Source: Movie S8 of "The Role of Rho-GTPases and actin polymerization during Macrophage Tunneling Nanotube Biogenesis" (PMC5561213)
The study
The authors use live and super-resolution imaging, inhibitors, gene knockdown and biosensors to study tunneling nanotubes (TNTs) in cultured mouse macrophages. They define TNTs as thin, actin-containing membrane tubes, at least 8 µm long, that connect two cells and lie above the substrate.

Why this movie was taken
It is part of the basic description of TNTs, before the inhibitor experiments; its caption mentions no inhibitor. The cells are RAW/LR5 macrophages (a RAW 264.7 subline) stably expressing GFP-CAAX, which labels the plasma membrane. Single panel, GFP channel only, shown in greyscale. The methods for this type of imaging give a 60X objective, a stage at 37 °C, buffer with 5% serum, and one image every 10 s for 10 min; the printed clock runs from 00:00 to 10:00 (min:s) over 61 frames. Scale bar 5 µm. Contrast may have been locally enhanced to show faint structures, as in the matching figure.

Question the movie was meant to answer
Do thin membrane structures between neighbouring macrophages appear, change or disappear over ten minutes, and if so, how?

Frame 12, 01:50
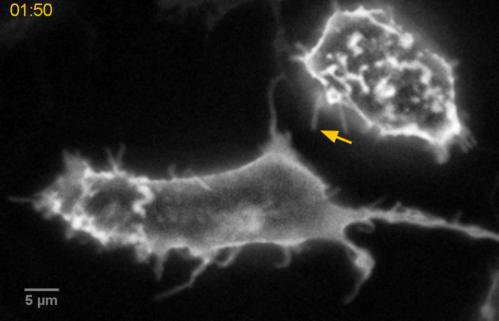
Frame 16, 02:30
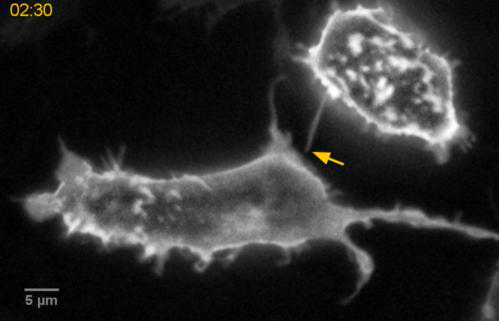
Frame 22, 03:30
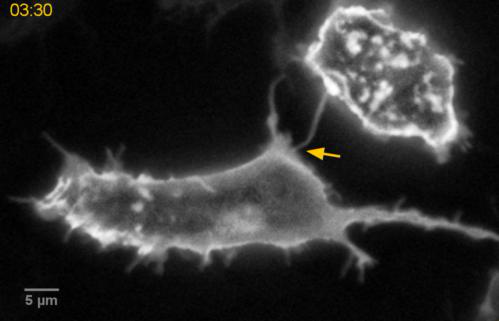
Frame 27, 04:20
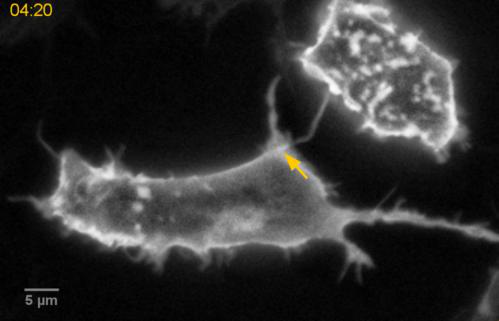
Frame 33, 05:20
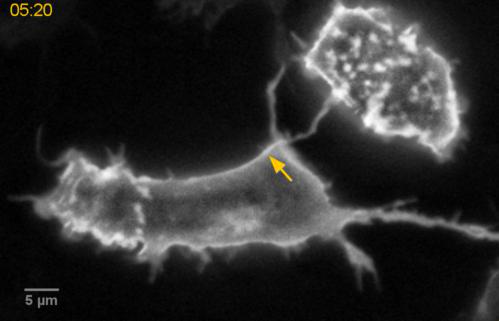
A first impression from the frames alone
The older process starts to gain membrane within about 20 s of the new finger touching the same cell, and both links later thicken together. Seen: the finger closes the gap by 02:40. The older process keeps its shape until then. From 03:00 it develops a swelling above its base and a rising GFP-CAAX signal, while the cell body does not brighten. After the finger's streak reaches the root of the older process (about 05:00), the process gains a bend and a knot, extends, and later thickens. From 06:40 the new bridge also thickens from the neighbour's side. Inference: contact by one protrusion may locally switch on membrane and actin delivery into another protrusion of the contacted cell, so links could promote each other at a shared site. One event cannot exclude coincidence or a small focus change.

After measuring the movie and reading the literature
Process was already swelling before the new contact
In the one macrophage pair filmed, a thin arm began to swell at its base about 30-50 seconds before a neighbour's finger touched the same cell, so the touch did not start it, although the swelling did grow about twice as fast just after the touch.

What is missing comes first. There is one contact event and one process; no second movie tests the sequence, no actin or GTPase marker was imaged here, and there is no Z-stack. A cause cannot be shown either way.

The first reader saw a neighbour's finger touch an elongated macrophage and, about 20 s later, an older process beside the contact begin to swell, and proposed that contact switched on membrane delivery. The swelling is real, but it did not begin then. The finger reaches the cell at frames 16-17 (02:30-02:40). The lower part of the older process leaves baseline at about frames 12-14, some 30-50 s earlier. For its base (rows 120-135) this order holds in 27 of 27 combinations of baseline, threshold and rendering.

Movie S8 was contrast-equalised with CLAHE, so fold changes in it are not quantitative. Movie S9, the DMSO control, is the same recording turned by 90 degrees. It is not a repeat, but it offers another rendering of the GFP and a DIC view. Both show the early start at the base. 

Three results go against a simple account. Higher up the process DIC crosses threshold only at frames 18-19, after contact. The growth rate doubles near contact, with a second break at frame 18.5. And only 1 of 3 time windows shows outward movement; between frames 35 and 43 the peak drifts back toward the root. I therefore claim one outward episode, net about 7.7 um in 210 s and in steps, not a train of outward waves. 

The doubled rate leaves room for contact reinforcing a swelling already under way. It is weak evidence: the same rate returns at frames 31-43 without a new contact that I saw, and a growing bulge may accelerate by itself. Another process of the same cell, away from the contact, swells and shrinks as well, by a crude box measure. In Movie S7 a swelling forms at the root of a link present from the start. 

The two links thicken together only as a slow trend; their frame-to-frame changes are uncorrelated.

Figs 3a and 4a show the process without comment. The nearest paper I opened, PMC4805541, describes actin waves that widen neurites at 2-3 um/min; kinship with them is inference. 

Verdict: swelling confirmed in 1 of 1 process; start after contact not confirmed; contact-triggered crosstalk not supported; reinforcement possible but untested. S8 and S9 should not be counted as two recordings.

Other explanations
1. Contact starts the swelling. For: steepest rise follows contact; DIC rows 115-125 cross at frames 18-19. Against: the base starts earlier in 27 of 27 settings. About 3%. 
2. Contact reinforces a swelling already under way. For: rate doubles, second break at frame 18.5, about 15 s after contact. Against: equal rate at frames 31-43 without a new contact seen; natural growth of a bulge would also accelerate; 1 event. About 15%. 
3. A shared earlier cause (neighbour's ruffle beside the process tip at 00:00-01:00, or a diffusible cue). For: basal DIC rise and finger emergence both fall at frames 10-12. Against: untested. About 15%. 
4. Focus or display processing. For: single plane; S8 was CLAHE-processed, so fold changes are not quantitative. Against: seen in the S9 GFP panel and at the base in DIC; steady body signal. About 5%. 
5. Transport in from beyond the tip. Against: first signal is at the root. About 2%.

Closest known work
Nearest, opened (passages): PMC4805541, actin waves in neurites: mostly from cell body outward, 2-3 um/min, transiently widen the shaft, followed by growth spurts; local Rac1 activation at the base can generate them. Same: start at the root, widening, net speed of the first event. Differs: neurons, actin marker, consistent direction; here 1 of 3 windows is outward and no actin was imaged. Left as new: only that one macrophage process shows such swelling, with a rate change near a contact. 
PMC5741660, PMC5372798, PMC6168249 (abstracts only): actin waves or blobs along neurites and dendrites; PMC6168249 reports movement both ways at about 1 um/min. 
PMC5788888 (opened, passages) and PMC13237313 (opened, passages): TNT reviews; the passages read do not describe a contact boosting another process. 
PMC7018976 (abstract only): model of beaded nanotubes. 
PMC5561213 (source, opened): Rac1 active throughout TNTs, Cdc42 at the base; compatible, not a test.

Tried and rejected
Drift, bleaching or body brightening as cause. CLAHE as cause. S9 as an independent repeat. Tight co-thickening. S10, S11 as tests. My own first claim that a series of swellings all move outward: withdrawn, 1 of 3 windows. Left-filopodium box discarded, baseline near zero. S1-S6 not opened. Searches for contact-induced protrusion in a receiving cell found no matching report in titles and abstracts.

